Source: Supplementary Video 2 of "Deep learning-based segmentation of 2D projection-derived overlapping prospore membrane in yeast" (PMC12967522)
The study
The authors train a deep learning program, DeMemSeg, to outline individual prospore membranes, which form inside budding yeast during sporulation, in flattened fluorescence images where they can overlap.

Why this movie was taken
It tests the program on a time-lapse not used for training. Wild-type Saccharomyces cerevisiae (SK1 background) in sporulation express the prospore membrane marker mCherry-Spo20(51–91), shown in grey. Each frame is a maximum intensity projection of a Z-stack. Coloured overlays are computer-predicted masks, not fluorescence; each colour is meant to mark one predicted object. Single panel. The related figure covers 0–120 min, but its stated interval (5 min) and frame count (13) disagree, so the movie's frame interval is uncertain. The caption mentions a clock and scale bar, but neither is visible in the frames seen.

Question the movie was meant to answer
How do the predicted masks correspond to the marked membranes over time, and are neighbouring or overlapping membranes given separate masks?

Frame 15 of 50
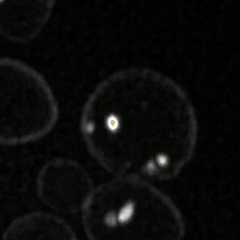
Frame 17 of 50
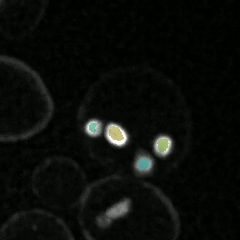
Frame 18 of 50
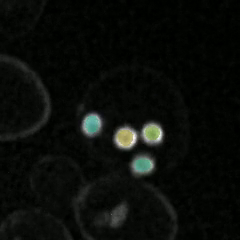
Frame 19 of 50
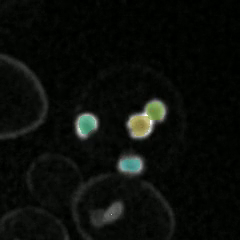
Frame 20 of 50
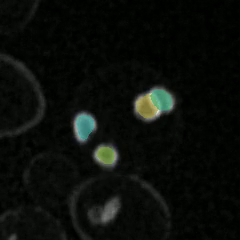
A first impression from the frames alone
Probe may exchange between rim and internal membrane in two cycles, not one. The notes treat the late loss as a single reversal. Seen as a whole, the lower cell first brightens its foci and dims its rim (frames 10-15). Its foci then fall sharply from frame 15 to 16 and stay weak, while its rim looks stronger again through about frames 17-31. The rim dims a second time as loops brighten (about frames 35-43), then recovers as they fade (frames 44-49). The touching upper cell brightens its own foci in the same 15-16 step, and the left neighbour's rim is steady, which argues against simple display scaling. Inference: this cell's internal membrane gains and loses probe affinity repeatedly, perhaps through fluctuating phosphatidic acid supply or competition by another process, so failure may have begun at frame 16, long before the visible loss.

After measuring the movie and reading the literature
Two-cycle membrane exchange looks like one late reversal
In one sporulating yeast cell the membrane marker moves inward and later returns to the cell edge once, when the internal membrane vanishes; an earlier partial return appears on only half of the visible edge, mostly beside a neighbour's very bright membranes, so it is probably an imaging shadow.

Raw stacks and other failing cells, which the claim needs, are not available. This is one lower cell in one recording; the companion video is the same recording.

Spo20(51-91) marks the mother plasma membrane first and forming prospore membranes later. The reader proposed that marker in the lower cell goes in, comes back, goes in and comes back again. I fitted the cell outline in each frame and measured rim and interior separately.

The first inward move is real: interior signal rises about fifteenfold between frames 10 and 15, and the free rim falls from 25 to 20. The last part is real and strongest: the rim falls to 13 at frames 39-46 while the internal loop is large, then returns to 23 in 16 of 16 angular bins as the loop rounds up and vanishes. The upper cell's membranes and the background stay steady meanwhile, and that cell's own rim does not return, so reversal is seen in 1 of 2 measured sporulating cells.

The middle step, on which 'two cycles' depends, is not a whole-rim event. The arc away from other cells is flat (20.3 to 20.8; difference interval -0.6 to +2.0 against a loss of 4.7) and unrelated to the interior. Eight of 16 bins do brighten, and six of those had lain within 16 px of the upper cell's very bright membranes. Pooled, the rim is reduced to 0.67-0.77 within 18 px of such membrane and is normal beyond. A restoration or projection shadow is my inference. Against it, two brightening bins lie 20-28 px away, three close bins did not brighten, and I found no general dark halo. A real local change at the contact remains possible.

The 15-16 drop in foci partly rebounds at 17, and its zigzag is shared by a small neighbour. The interior does show two maxima, but a sum over a projection is not total marker, and the successful upper cell's membranes dim too as they spread. The loop nearly doubles in area after frame 16, so failure had not visibly begun. A small spot reappears at frame 50, unexplained.

Best description: two downward steps, a plateau, one late reversal. Cause, including lipid supply or competition, is untested.

Fig. 4 appears to end near frame 36, before the reversal; Fig. 5, the graphical abstract and the text read do not discuss it. The nearest paper opened, PMC4863634, shows small arrested membranes without marker return. The proposed extra cycle is most likely artefact; the late reversal, which the first reader already noted, deserves more cells.

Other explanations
1. Two true exchange cycles. For: 8 of 16 rim bins rise after frame 20, two of them 20-28 px from bright membrane; interior has two maxima. Against: the free arc is flat (interval excludes a full return) and uncorrelated with the interior; beyond 18 px the pooled rim stays at 0.96-1.01. About 0.12.

2. Real but local rim change at the cell contact, with no relation to the interior. For: the same proximity data; the touching upper rim fades over frames 14-18. Against: the dark gap follows the bright membrane's position. About 0.1; not separable from a shadow without raw data.

3. Focus drift or display scaling explains everything. For: shared flicker. Against: late rim and interior move oppositely while the upper cell and background are steady. Rejected for the late phase (0.03), contributory for the 15-16 drop. Stack depth of this time-lapse is not stated separately.

4. Late rim dimming is a shadow of the cell's own loop. For: a notch where the loop tip meets the rim at frame 38. Against: all 16 bins dim (to 0.47-0.88), including the far right arc. Not separately tested by distance to the loop. About 0.08.

5. Phosphatidic-acid fluctuation or competition as cause. Not measured; the probe also binds other anionic lipids. Cannot be judged.

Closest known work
Nearest: PMC4863634 (opened by passages), time-lapse of GFP-Spo20(51-91) in wild-type, spo73 and spo71 cells. Same marker type and stages; mutant membranes stop at a small size, with no account of marker returning to the mother rim in the passages read. Left as possibly new: the late return with loss of the internal membrane, in 1 cell.
PMC10890087 (opened): review; ady3 cells can form four prospore membranes yet mature fewer spores, and nutrients set how many start. Similar outcome, no marker-return kinetics in the passages read.
PMC4659569 (opened): same probe in mutants; warns it binds several anionic lipids; no return time course in the passages read.
PMC4245137 (opened): probe biochemistry, not specific to phosphatidic acid; no sporulation dynamics.
PMC8372973 (opened): PI 4-kinase Stt4 moves from prospore to mother membrane on Efr3 overproduction; different protein and cause.
PMC7828665 (opened): same marker, no return in the passages read.
PMC12689160 (opened): companion protocol; nothing on this cell in the passages read.

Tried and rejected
Display rescaling: background flat. General dark halo: tested and came out against me (median background beside bright membranes is raised); the proximity test supports a local rim deficit but not its mechanism. Change by bin against nearest distance: rho -0.51, p=0.04, post hoc over 16 non-independent bins. Left neighbour as late control: leaves the field, its edge falls from about frame 36, so unusable after about frame 32. Small-cell rim is near the detection floor. Frame-19 values at 70-100 deg include bright upper-cell membrane. Frame 14 of the second movie was poorly matched. The mixed-arc ring measure suggested partial recovery that was absent in the free arc. Upper-cell rim fits at frames 27-33 (12-19) are contaminated by its own membranes. The lower-left cell is mostly out of frame and was not measured.

